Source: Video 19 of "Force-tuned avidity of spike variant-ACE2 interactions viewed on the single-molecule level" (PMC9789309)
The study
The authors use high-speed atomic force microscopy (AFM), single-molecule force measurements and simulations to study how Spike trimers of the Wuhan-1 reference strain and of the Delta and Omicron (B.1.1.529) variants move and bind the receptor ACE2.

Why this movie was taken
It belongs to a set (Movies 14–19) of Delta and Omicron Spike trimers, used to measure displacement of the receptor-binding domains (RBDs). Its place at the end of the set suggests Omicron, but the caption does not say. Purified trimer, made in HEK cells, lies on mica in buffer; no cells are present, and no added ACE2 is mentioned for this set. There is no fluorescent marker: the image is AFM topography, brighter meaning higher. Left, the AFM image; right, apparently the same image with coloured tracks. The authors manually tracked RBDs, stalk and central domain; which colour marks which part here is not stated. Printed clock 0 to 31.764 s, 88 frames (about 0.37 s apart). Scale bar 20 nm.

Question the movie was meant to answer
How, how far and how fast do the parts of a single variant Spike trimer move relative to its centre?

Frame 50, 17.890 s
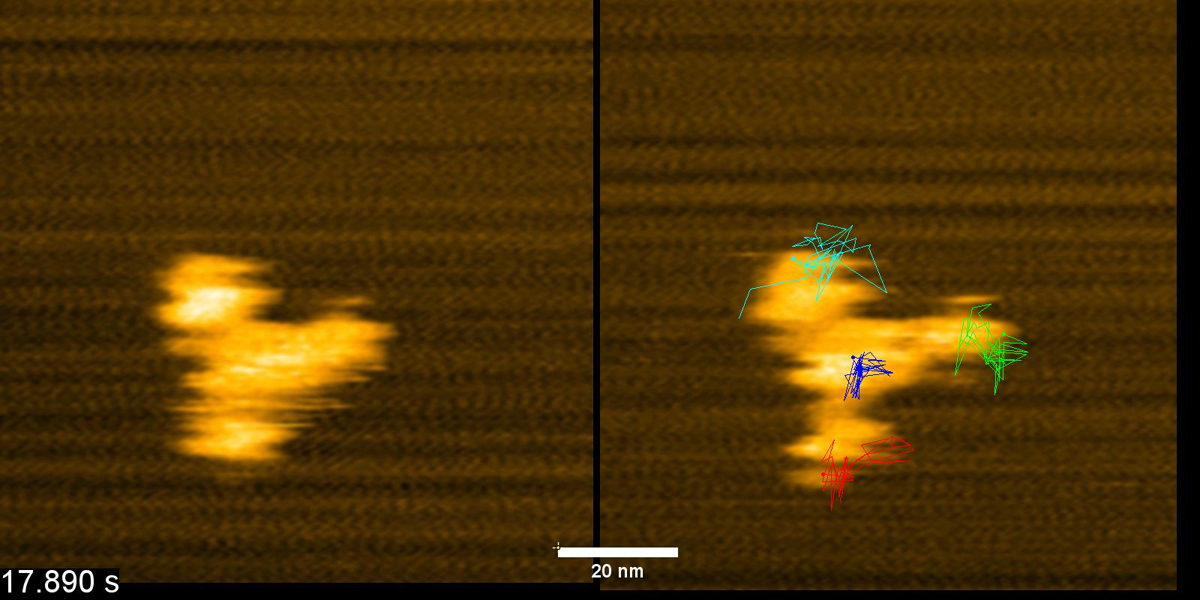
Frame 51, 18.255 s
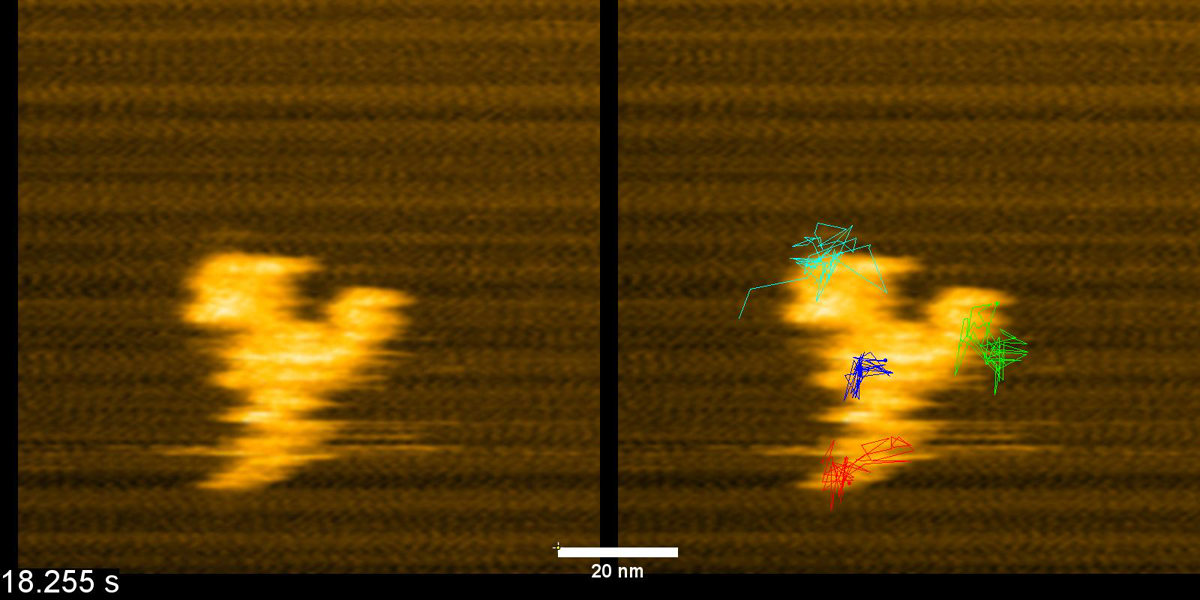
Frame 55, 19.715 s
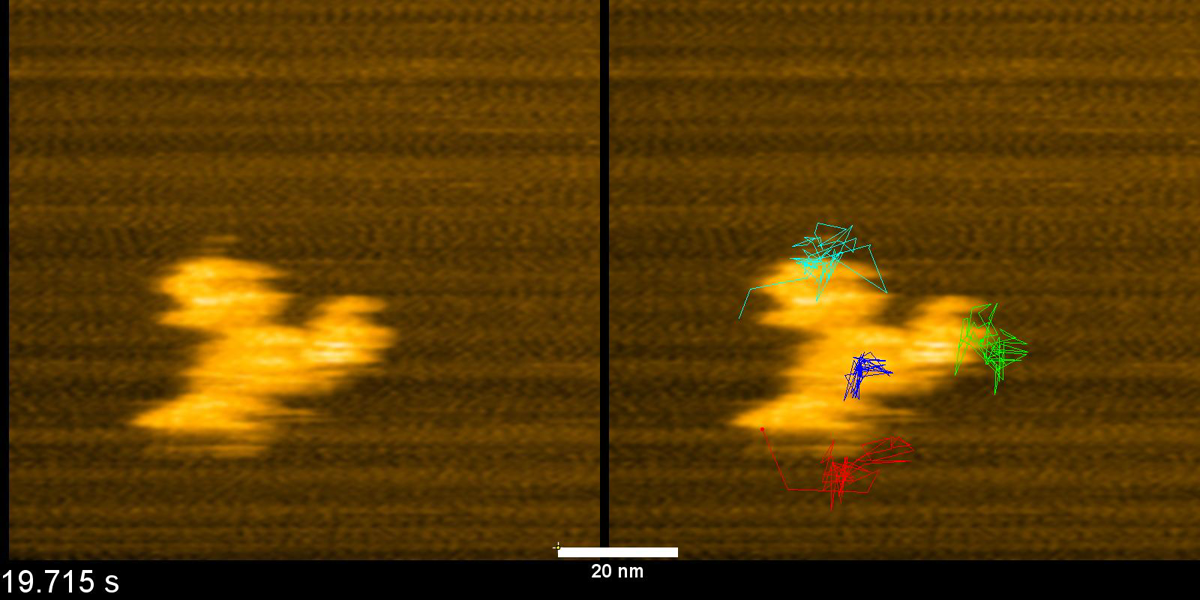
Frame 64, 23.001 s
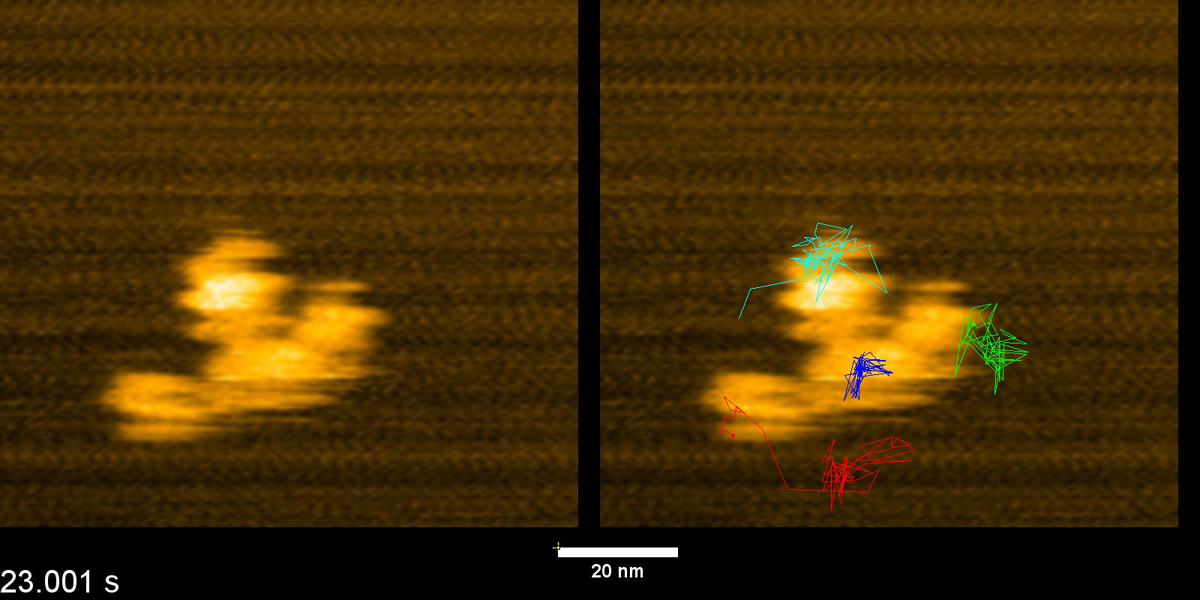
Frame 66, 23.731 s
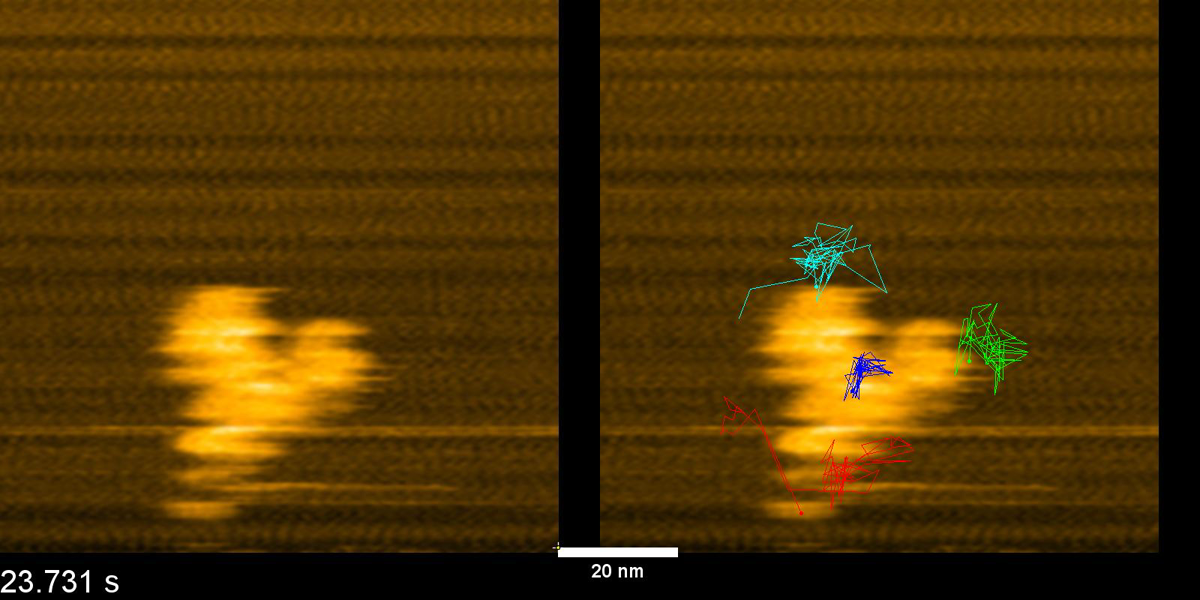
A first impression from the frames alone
Narrow lobe swings into a folded position, stays about 4 s, then returns in about one scan. Seen: the lobe breaks into offset pieces at 18.99 s, lies folded toward the mobile lobe's side by 19.7 s, becomes a rounded knob on a low, streaky link, and has largely left by 23.7 s. By frame 68 it is a continuous straight column again. Entry and exit each take one or two scans, while the dwell lasts more than ten. This looks like switching between two wells and not free diffusion. Inference: it could be a metastable hinge position of an S1 arm (or stalk), or a temporary mica contact that lets go. Frame 85 revisits a similar direction briefly as a lean, which hints at a preferred angle. The tip is a rival cause, since a full-line disturbance lies at the junction in the exit scan.

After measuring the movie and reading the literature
Spike arm swings aside, pauses, then returns
Once, in one coronavirus Spike trimer filmed on mica, a narrow arm stretched out, swung about 60 degrees to one side, stayed there for about four seconds and came back within one or two scans; the cause was not tested, and brief sticking to the surface is the likeliest guess.

The tests that would settle the cause (another surface, other tip forces, a rotated scan, labelled domains, raw heights, many trimers) cannot be run on this file. What follows is one event in one arm of one trimer; none of five other movies opened gave a clean repeat, and my automatic counter was not valid.

The event itself is real. The narrow lower arm points roughly straight down until frame 53, leans 31 degrees at frame 54, reaches 57 at frame 55 and stays at 59-70 degrees through frame 65. It is broken at frame 66 and straight again at frame 67. The folded stay is 11 scans, about 4 s. The other two arms barely move, so drift or rotation of the whole particle is not the cause.

The arm also lengthens before it swings: reach rises from 17.5 nm to 21-26 nm in frames 51-54, some of them streaky scans, and averages 23.9 nm while folded. The folded lengthening nearly vanishes if the hinge is placed far to the left.

Several measurements count against a special folded state. Frames 30-39 of the straight arm are equally still (SD 3.4 degrees). Frame 85 reaches only 45 degrees, part of a broad spread after release. Brightness does not drop in the folded lobe. A correlated random walk with the trace's own statistics gives such a stay in about 1% of runs, but the threshold was chosen afterwards. One visit cannot establish two wells.

An extended arm whose tip sticks to mica and lets go is my best guess (about 50%). The tip of the microscope is a serious rival: the swing lies mainly along the fast-scan axis and a full-line streak crosses the exit scan, although streaks elsewhere led to no lasting swing.

The paper reports fast, wide arm motion and chance interactions of the binding domains with mica. The plot cited for this set (Supplementary Fig. 2) has frame counts matching Movies 14 and 17 alone, so this movie was apparently left out. The nearest later paper finds wide extensions on mica and calls them an upper bound. Neither describes pauses in the passages read. What is left as new is a single timed pause.

A caution for users: in 12 of 88 frames the right panel repeats an older image, including frame 67, which still shows the folded arm after it has left.

Which domain the arm is, which variant this is, and why it paused remain unknown.

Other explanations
1. Intrinsic metastable hinge position (two wells), about 18%. For: gap in the angle histogram and 11 consecutive folded scans; an AR(1) surrogate with the trace's own mean, SD and memory gives such a run in 0.9% of simulations (threshold chosen after seeing the data). Against: 1 visit only, reach changes with angle, other frames fill angles up to 46 deg, 0 of 5 movies repeat.
2. Tip-driven displacement, about 18%. For: shift mainly along the fast-scan axis (dx about -16, dy about -6 nm); a full-line streak crosses exit frame 66; frames 51 and 53 just before entry are streaky in the lobe. Against: the both-sided streak test found none in 53-55, but it also missed the visible streak in 43, so this is weak; streaks in 4, 43, 46 and 83 led to no lasting swing; the position outlasts 11 scans. The authors state no noticeable dragging, not tested for this movie.
3. Ordinary diffusion that happens to dwell, about 10%: unlikely by the surrogate, not excluded.
4. Registration, stale frames or splicing, about 2%: left panel clean and other arms fixed.
5. A second bound object, about 2%: the lobe moves continuously into the knob position in frames 54-56.

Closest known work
Nearest: PMC9789309 (source, opened): same technique and the same kind of large arm swings, mica interactions mentioned; no dwell analysis.
PMC13528683 (opened in part): HS-AFM of ten Spike versions on mica; arc-like movement, extensions 10-40 nm for Wuhan, BA.1 mean 18.35 +/- 3.49 nm; wider extension on a surface. A 24 nm reach is within that range. No pause or two-position analysis in passages read.
What is left as new: one timed extend-hold-return episode, about 4 s, in one arm.
Abstracts only, not opened: PMC7883093 (S1 adsorption on oxides), PMC10888245 (laminin) and PMC8325961 (cadherin), flexible proteins by AFM.

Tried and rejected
- Mean angle of the whole lobe: contaminated by core pixels; replaced by the distal tip.
- One-sided streak counter: fires in most frames; replaced by a both-sided test that misses the visible streak in frame 43.
- First polar kymograph: core misplaced in frames 54-57; fixed by a registered hub for the main movie.
- Automatic excursion detector (a check gave no output): swaps arms; counts discarded.
- Reading frame 67 from the right panel: a stale copy.
- Claim that folded stillness is unique: rejected, frames 30-39 are as still.
- Claim that frame 85 revisits the same position: rejected, 45 against 59-70 deg.

